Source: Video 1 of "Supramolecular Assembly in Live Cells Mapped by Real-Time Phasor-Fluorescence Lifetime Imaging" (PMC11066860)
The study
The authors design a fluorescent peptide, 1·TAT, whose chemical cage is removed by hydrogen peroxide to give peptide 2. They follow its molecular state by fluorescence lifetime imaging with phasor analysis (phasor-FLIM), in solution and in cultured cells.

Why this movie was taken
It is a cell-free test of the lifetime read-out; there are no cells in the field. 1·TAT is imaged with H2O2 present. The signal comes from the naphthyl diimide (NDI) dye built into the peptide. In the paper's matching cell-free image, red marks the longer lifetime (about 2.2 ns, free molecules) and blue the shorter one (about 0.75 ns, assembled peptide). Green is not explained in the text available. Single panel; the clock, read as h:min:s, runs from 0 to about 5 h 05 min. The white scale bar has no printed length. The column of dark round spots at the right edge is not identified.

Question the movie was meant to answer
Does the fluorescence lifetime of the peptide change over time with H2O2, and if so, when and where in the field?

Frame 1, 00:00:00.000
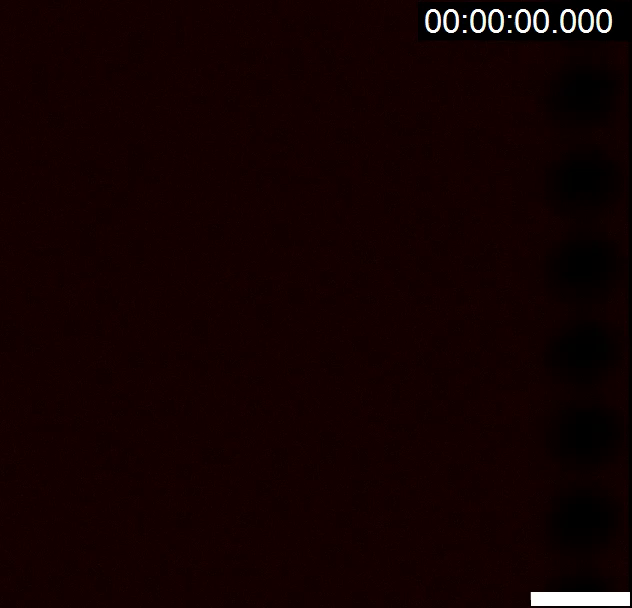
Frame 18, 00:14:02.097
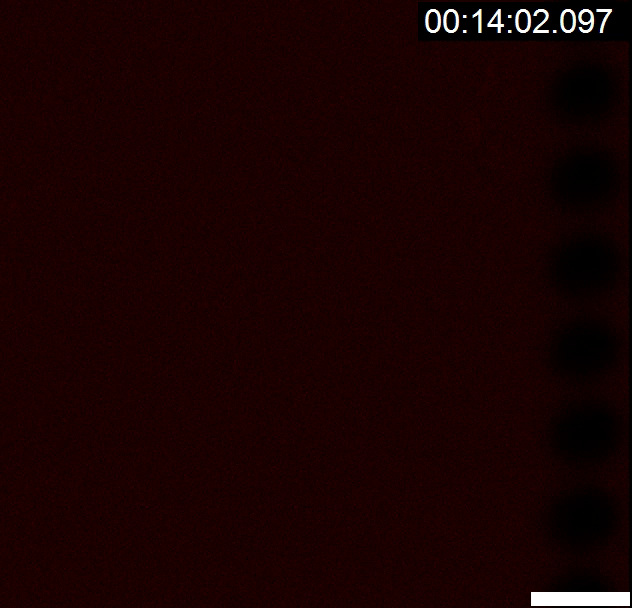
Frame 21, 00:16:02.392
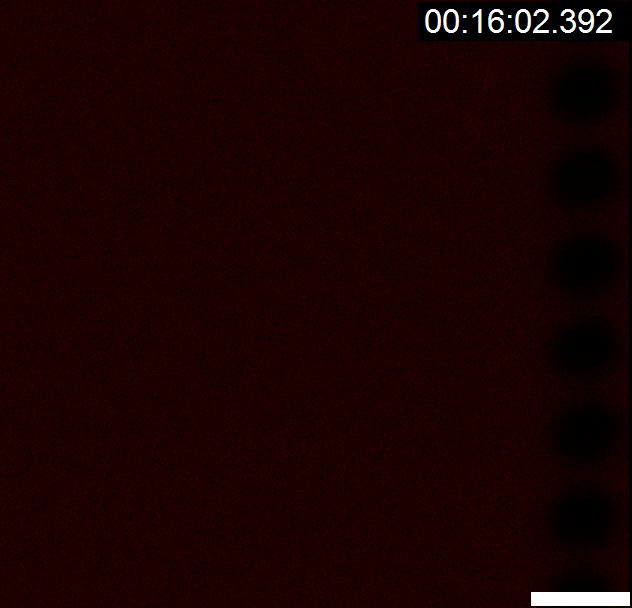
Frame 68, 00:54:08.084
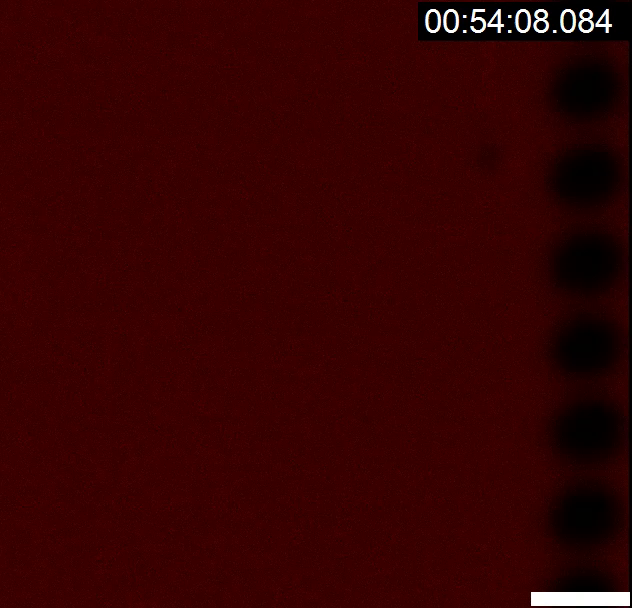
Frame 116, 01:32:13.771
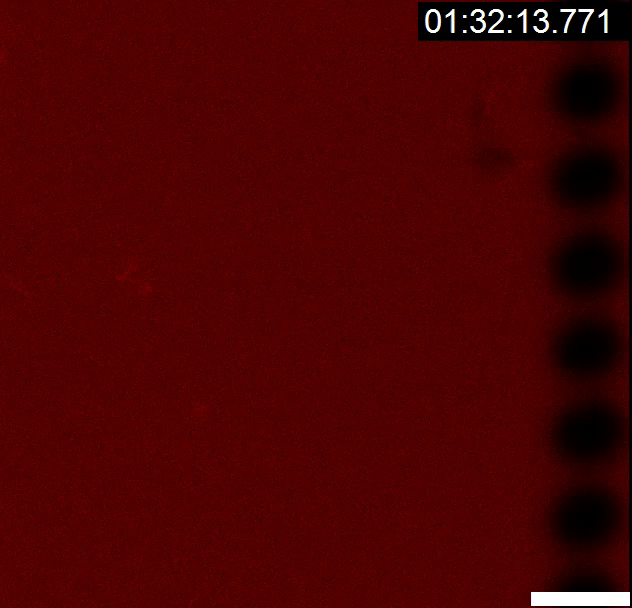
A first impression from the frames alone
Bulk emission rises about sevenfold with no lifetime-class change, then slows as aggregates accumulate. Seen: brightness climbs smoothly and evenly from the first minutes, well before any short-lifetime aggregate, and its rise is visibly slower in the last two hours, when packed aggregates multiply. Established: a change in quantum yield caused by dynamic quenching normally changes lifetime too; static quenching or a change in absorption need not. Inference: a brightness gain in an unchanged class points to dark ground-state complexes being released, altered dye absorption, or more dye in the plane. If it tracks free peptide 2, the lag and the slowing resemble build-up to a critical concentration, after which extra peptide goes into aggregates. That would make bulk brightness a separate read-out of uncaging, which lifetime alone misses. Exhausted precursor, laser or focus drift, or display scaling could look similar.

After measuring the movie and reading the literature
Peptide solution brightens sevenfold before lasting clumps appear
In one cell-free movie with peroxide, the whole peptide solution becomes about 7.5 times brighter on screen while keeping its long-lifetime colour, and the brightening begins to slow well before lasting clumps appear, so the slowing is not explained by clumps soaking up free peptide; the cause is untested.

No peroxide-free well, medium blank, raw photon counts or early bulk lifetimes are available, so the cause of this brightening is untested, and it rests on one movie.

What is seen is largely as the first reader described. Away from the marks, the solution's red level climbs from 19.2 to 144.3, or 7.5-fold, over 305 minutes; green and blue medians stay at zero. The rise is even across the field. The dark dots match the dish grid in Fig. S57, and their normalised profile barely changes, so focus drift is not the cause. Relative noise falls from 14% to about 3%, as expected if photons increase, but a stricter noise test failed to show constant gain, probably because of compression.

The title's timing is wrong. The rise slows gradually from about 60-80 minutes. Strong green or blue pixels are absent through 156 minutes and cover 0.2% at 217 minutes, when the slope has already fallen by more than half. One saturating exponential, time constant 161 minutes, describes nearly all of the curve. A late shortfall of 8 units against a fit to the first 150 minutes leaves room for a small loss to aggregates.

The critical-concentration idea is not supported. The threshold is near 9 uM and this test used 120 uM, so free product should cap at about 7.5% conversion. Light scattering at 25 uM already finds 150-200 nm particles at 20 minutes.

The photophysical idea survives as inference. Red is a broad class: 1·TAT at 2.9 ns and free peptide at 2.20 ns are both red, so lifetime could fall while brightness rises. That would point to static dequenching or altered absorption. Against it, the paper says the product absorbs slightly less than the precursor, and the curve fits the published product kinetics poorly, having no 20-minute lag and lagging later, in a different solvent.

None of four cell movies shows a several-fold background rise. They have no peroxide reported as added, but they are not matched controls.

The passages I read do not mention the brightening. Fig. S44 shows this movie from 2 hours with nearly equal backgrounds, whereas the movie rises 1.5-fold there; one was rescaled, so display or laser change remains a live rival at about 20%. Brightening on boronate oxidation is familiar, 3.6-fold in one probe (PMC5838387). I rate this a plausible, unreported turn-on of an ordinary kind.

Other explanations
Shares are exclusive and approximate.
1. Display scaling, laser or detector change, 20%. For: Fig. S44 backgrounds look nearly equal at 2-5 h while the movie rises from about 96 to 144, so one was rescaled; noise test inconclusive. Against: smooth curve; relative noise falls.
2. Mixing, settling, temperature or evaporation, 10%. For: slow start. Against: uniform field, smooth 5 h course.
3. Medium fluorescence or its oxidation, 7%. No blank; cannot be excluded.
4. Free peptide 2 rising to a critical concentration, 5%. For: late 8-unit shortfall; slowing curve. Against: threshold about 9 uM with 120 uM total, so a cap near 7.5% conversion; slowing from about 60-80 min without a break; DLS particles of 150-200 nm at 20 min in a 25 uM test.
5. Focus drift, under 3%: grid profile stable.
Within the best explanation, about half is assigned to break-up of quenched 1·TAT associates or loss of a charge-transfer contact with the cage; untested. Against the cage contact: deboronation is complete by 20 min in HPLC, but half of the rise takes nearly 100 min.

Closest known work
Nearest opened: PMC5838387 (passages): boronate peroxide probe that brightens 3.6-fold. Same kind (turn-on after boronate oxidation); different dye, no lifetime or assembly in the passages read. What remains new is only the unreported several-fold bulk rise in this peptide system within one lifetime class.
PMC11066860 (source, opened): same movie; lifetime shift reported, bulk intensity not.
PMC13248644 (opened, passages): a perylene-diimide radical anion loses intensity without lifetime change (static quenching); analogous logic, opposite direction.
Abstract only: PMC10891862 (peroxide probe using aggregation-induced emission), PMC12829517 (furin-triggered isopeptide assembly), PMC10884809 (phasor-FLIM of amyloid).

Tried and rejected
Broken-line fit for a threshold: worse than one exponential. Focus drift: rejected by grid profile. Same-brightness noise test for fixed gain: failed, did not support my reading. Match to the HPLC product curve: poor, early and late. Four cell movies as controls: unmatched, consistent only. Literature searches for a dye-specific precedent: none found. Could not be run: peroxide-free and blank wells, raw counts, lifetime by time, concentration series.

